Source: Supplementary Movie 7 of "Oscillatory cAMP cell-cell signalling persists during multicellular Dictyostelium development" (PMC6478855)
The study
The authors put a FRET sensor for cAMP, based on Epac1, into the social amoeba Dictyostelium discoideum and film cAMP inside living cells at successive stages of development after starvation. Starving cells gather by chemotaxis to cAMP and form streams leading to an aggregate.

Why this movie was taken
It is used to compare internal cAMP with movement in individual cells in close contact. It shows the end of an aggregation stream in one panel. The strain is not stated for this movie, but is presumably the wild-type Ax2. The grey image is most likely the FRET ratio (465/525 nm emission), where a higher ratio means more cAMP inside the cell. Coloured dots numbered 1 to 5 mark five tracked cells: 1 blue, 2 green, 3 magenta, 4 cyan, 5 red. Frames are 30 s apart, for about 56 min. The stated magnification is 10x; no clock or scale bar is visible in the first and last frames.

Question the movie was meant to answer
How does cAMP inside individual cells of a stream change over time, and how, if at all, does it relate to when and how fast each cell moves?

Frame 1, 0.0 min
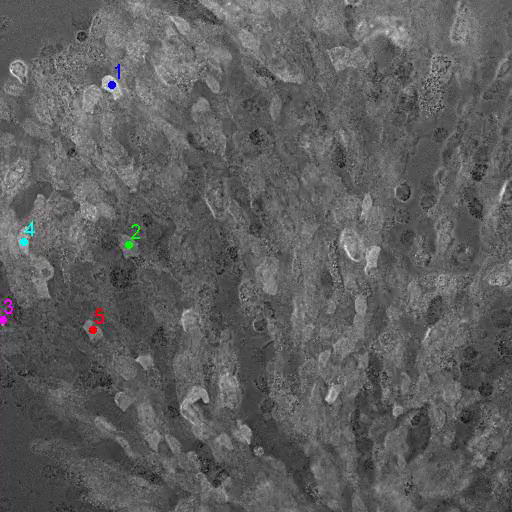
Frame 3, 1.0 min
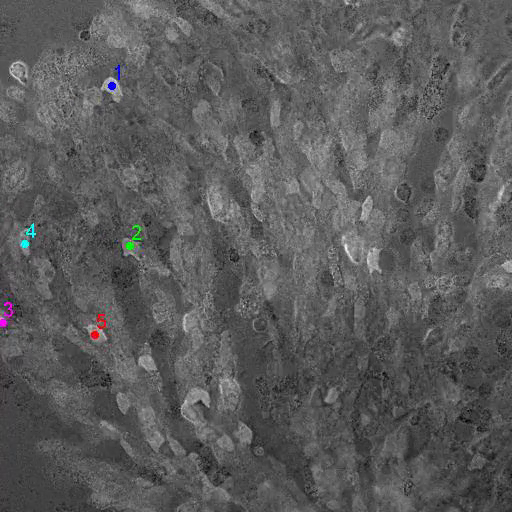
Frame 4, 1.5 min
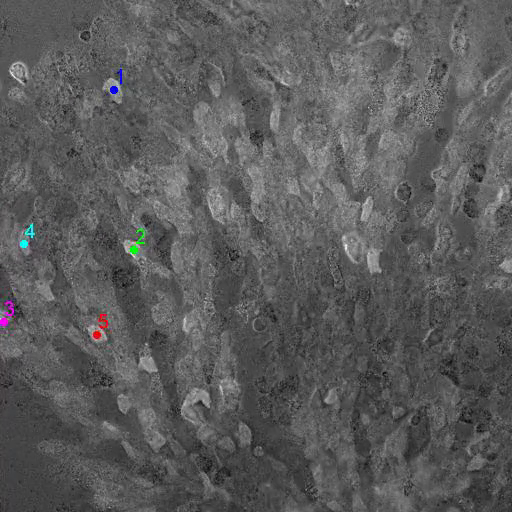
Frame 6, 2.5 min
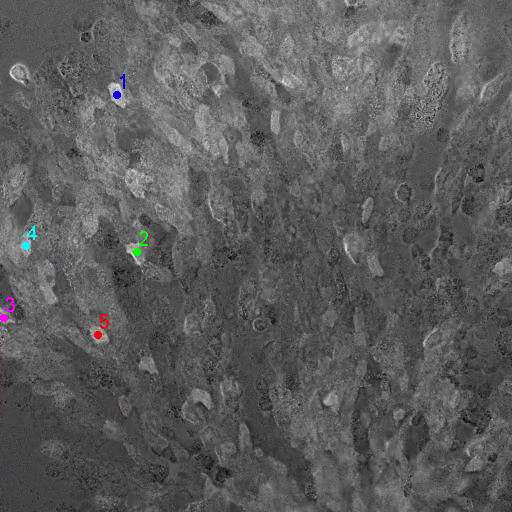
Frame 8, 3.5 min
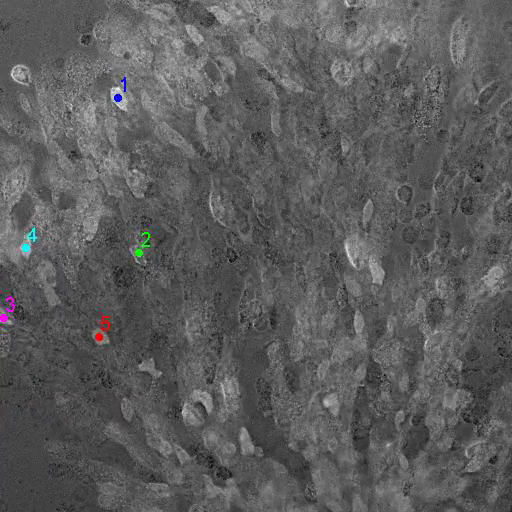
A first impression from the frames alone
Wave-timed stepping fades while the cAMP waves keep running. Seen: until about 22.5 min the tracked cells move fastest as cAMP around them rises and slowest just after it peaks (notes: about 1.2 and 0.7 times usual pace). The modulation weakens by 40 min and is not detectable in cell 1 afterwards, yet waves still pass every 3.5-4 min. Cells 1, 2 and 4 also speed up 1.6-1.9 times after 22.5 min without a faster rhythm. Known: frequent waves can make cells persist across a whole wave. Inference: movement may be released from wave phase before oscillation itself stops, with contact guidance or directional memory taking over. This would be an intermediate state between pulsed chemotaxis and wave-independent collective migration. The late evidence is only one cell, which lies in a side arm.

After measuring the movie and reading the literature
Stream cells pause less as waves continue
In one of two wild-type fields where it could be tested, Dictyostelium cells gradually stopped pausing between cAMP waves as their stream finished gathering, so the wave-timed speed change fell by about half or more without vanishing, although waves of the same period still passed.

Two results limit this finding. The only other wild-type field comparable over time, Movie 6, showed no fading (0.11 then 0.19), and in Movie 7 the coupling is reduced, not lost. The claim therefore covers one of two testable fields.

Starving Dictyostelium cells move in steps: they advance as a cAMP wave arrives and slow when it has passed. The first reader thought this timing fades in a late stream while the waves keep running, but had one late cell. Before 22.5 min, three of five marked cells are clearly wave-timed; later none is. Cell 1 after 40 min cannot settle it, because random data reach 0.42 against its 0.09. I therefore matched small patches across the whole stream and separately followed bright cells.

On the grid, the wave-timed speed change falls from 0.30 to 0.28, 0.21, 0.15, 0.11 and 0.06 of mean speed over 53 to 20 image blocks. In tracked cells (98 to 410 per window) it falls from 0.31 to 0.14-0.17. Period and local wave strength hold. The fall is seen in one fixed central region and at matched speed, with little sideways signal. An added oscillation is recovered equally early and late (96 and 94%).

The change is mainly lost pausing. By 40-48 min, falling-phase speed has nearly doubled and near-stationary cells drop from 27 to 12%. Until 31 min base speed rises with unchanged absolute amplitude; afterwards the amplitude itself falls. Cells within waves keep their own cAMP amplitude, yet are less modulated at equal amplitude to 48 min.

Some measurements go the other way. The left arms recover to about 0.2, 28 strongly oscillating late tracks return to 0.29, pausing partly returns in the last window, and over all tracked cells coherent cAMP swings decline.

The cause is untested. Memory and contact guidance, overlapping cell layers and unseen external gradients all remain possible, and these files cannot decide between them.

Fig. 4 plots these cells for 35 min, and the paper says correlation varies within a cell over time, without a trend. A 2023 study saw directional order persist between waves as frequency rose; a 2019 study found velocity coupled to cAMP up to tight mounds. What is left as new is a partial, measured loss of pausing at constant period in one stream, worth repeating with nuclear markers and optical sections.

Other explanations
1. Only dilution by faster base speed (0.15 alone): fits to 31 min; afterwards absolute amplitude falls and the fall remains at matched speed.
2. Tracking less sensitive in thicker, blurred late tissue (0.15): match quality does fall, 0.82 to 0.73; an added oscillation is recovered at 94% late and single-cell tracks agree. That control moves everything together, so it does not exclude overlapping layers moving at different phases.
3. Weaker or altered extracellular cAMP gradients (0.25): not measured. Internal period and local amplitude hold; wavelength shortens 335 to 255 px and wave speed 43 to 34 px/frame, mostly before 31 min. Over all tracked cells, including those outside clear waves, coherent own-cell FRET falls 12.6 to 6.9, so part of the late tissue does oscillate less.
4. Geometry, cells squeezed and turned from the wave axis (0.3 as contributor): direction cosine -0.92 to -0.79; but the central box falls too.
5. Cell 1 just too noisy: true of that cell (noise level 0.42), does not explain the population trend.

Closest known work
Nearest: PMC10027319 (eLife 2023; passages opened). Once wave period is below 4.5 min, chemotaxis index and velocity correlation no longer relax between waves. Same: movement gradually bridges waves. Differs: directional order, not speed coupling; driven by rising frequency at aggregation onset; front speed rises with each wave.
PMC6345914 (Hashimura 2019; passages opened): cell velocity oscillates with cAMP at the same period in early aggregation, loose and tight mounds; waves vanish in slugs. It speaks against a general uncoupled stage while waves run.
PMC6478855 (source): same cells, variable correlation, no trend.
PMC7213982 (contact following) and PMC7877599 (directional memory): abstracts only. Skoge 2014 and the older mound papers of Weijer's group were not found and not checked.
Left as new: a time-resolved, population measure of partial loss of pausing at constant wave period in one late stream.

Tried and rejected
Cell 1 alone as proof of complete loss: too little power. Complete uncoupling: residual locking in 115 late tracks. Tracking gain, region mix and speed mix as full explanations: rejected. Loss of own-cell oscillation as full explanation: rejected within waves, not for all late tissue. Faster rhythm: period 3.6-3.8 min throughout. Repeat in Movie 6: fading not found. Movie 2: flow over three long windows gave no output; a shorter run gave early only. Movie 8 flow not measured; Movie 10 only to 45 min.

